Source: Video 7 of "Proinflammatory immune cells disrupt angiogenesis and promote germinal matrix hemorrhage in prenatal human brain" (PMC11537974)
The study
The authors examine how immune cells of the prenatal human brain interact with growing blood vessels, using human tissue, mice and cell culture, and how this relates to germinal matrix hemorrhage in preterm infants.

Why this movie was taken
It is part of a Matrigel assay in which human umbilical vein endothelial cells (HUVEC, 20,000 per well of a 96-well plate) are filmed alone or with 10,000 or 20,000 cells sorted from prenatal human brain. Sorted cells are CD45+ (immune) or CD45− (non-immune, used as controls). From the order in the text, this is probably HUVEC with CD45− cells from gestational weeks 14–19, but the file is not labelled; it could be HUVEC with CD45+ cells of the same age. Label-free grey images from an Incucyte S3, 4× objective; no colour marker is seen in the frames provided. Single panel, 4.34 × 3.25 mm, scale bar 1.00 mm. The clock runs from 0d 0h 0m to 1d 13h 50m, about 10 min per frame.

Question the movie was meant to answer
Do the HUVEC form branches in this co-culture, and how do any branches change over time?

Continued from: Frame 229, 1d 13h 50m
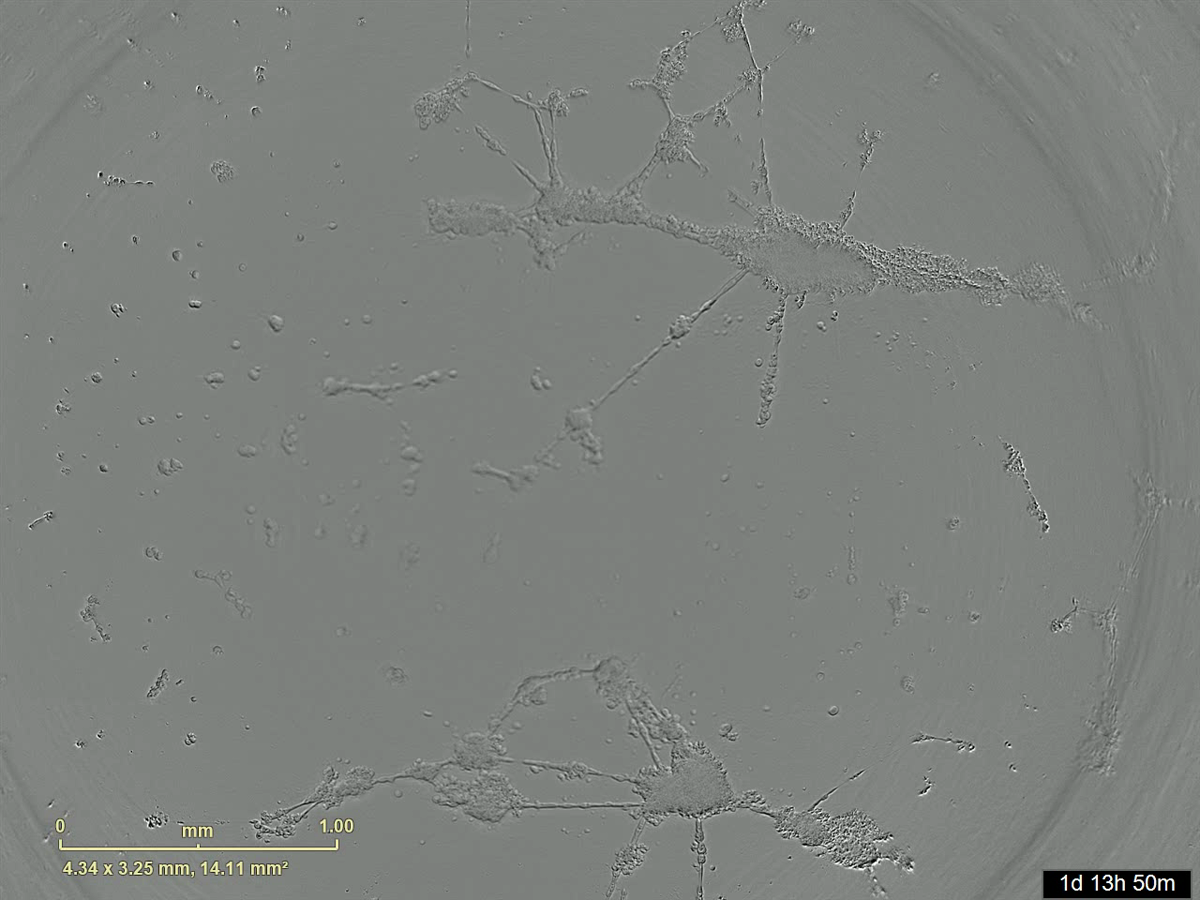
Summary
HUVEC on Matrigel build a network by attaching, pulling on matrix and neighbours, and joining end to end. Integrin adhesion, actomyosin tension and VE-cadherin contacts probably drive this, but none was imaged. Cells were still round at 20 minutes, some lengthened by 40, and spindle-shaped cells enclosed many meshes by 1h 30m, too fast for division. The main frame was set by about 4 h. By 6h 20m, small meshes had merged into fewer, larger ones.

From then on contraction dominated. Dense patches narrowed into trunks, pores closed and paired cords zipped together, while thin links parted. Some links were remade, at about 13h 30m, 18 h, 1d 0h 30m and 1d 3h, but this did not offset the losses. The main bridge thinned to a thread in its lowest part by about 1d 2h and snapped between 1d 12h 10m and 1d 12h 20m, springing back about 0.4 mm. At 1d 13h 50m compact hubs, the lower arch and a central diagonal cord remained. Cell death may have contributed but was not resolved.

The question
Yes, HUVEC form branches in this co-culture: they appear within about 1.5 h and settle into a coarser layout by 4 to 6 h. They are then pruned, gradually at first. A rough count of clearly enclosed larger meshes falls from about 14 at 3 to 4 h to 10 at 6h 20m, 6 at 19h 40m and 4 at the end, while the area covered by cells in the central field falls from about 46% at 3 h to 15%. The upper and lower networks are separated after 1d 12h 20m. No sustained renewal occurs.

For branch formation and change in this well, the movie answers clearly. For the partner cells' role it does not answer: their identity is unconfirmed and they cannot be told from HUVEC. Three sister wells of the study, whose conditions are not marked in the files, also form networks by about 6 h. One of them still keeps about half of its early meshes at 38 h while another has lost most of its meshes by 17.5 h. Pruning speed therefore varies between wells, but seeding density does too, so labelled replicates are needed. Fine links depend on focus, individual branches were not counted, and lumens are not shown.

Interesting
First, the main bridge hung on a thread for about 10 h before it snapped. The thread is resolved in the sharpest frames at 1d 9h 20m and 1d 10h 30m, and recoil of 0.4 mm within 10 minutes shows that tension was stored to the end. Whether the thread is a cell process or a matrix strand is unknown. Laser-cutting cords, with beads in the gel, a membrane label and with or without a myosin inhibitor, would test this.

Second, thin links break and are remade: the central strand parted and rejoined within about 1.5 h, and the side chain within about 2.5 h. Endothelial pairs on gels of intermediate stiffness also attach and detach repeatedly (PMC4133044). Lasting loss may come only when cells are too far apart or too weak to reach again. Membrane-labelled HUVEC filmed at one fixed focus would test this.

Third, the longest-lasting structures arose from or beside initially crowded areas, while sparse cells became short chains and clumps. Local seeding density may set branch survival. The association is clear in this one well, but gel height also varies. Patterned seeding on level gel would test it.

Fourth, late hubs and cords become granular and beaded, with rounded cells at their margins. HUVEC may be losing adhesion or dying, or partner cells may be sorting to the surface. I am unsure, since focus also changes texture. A caspase dye and separately labelled populations would distinguish these.

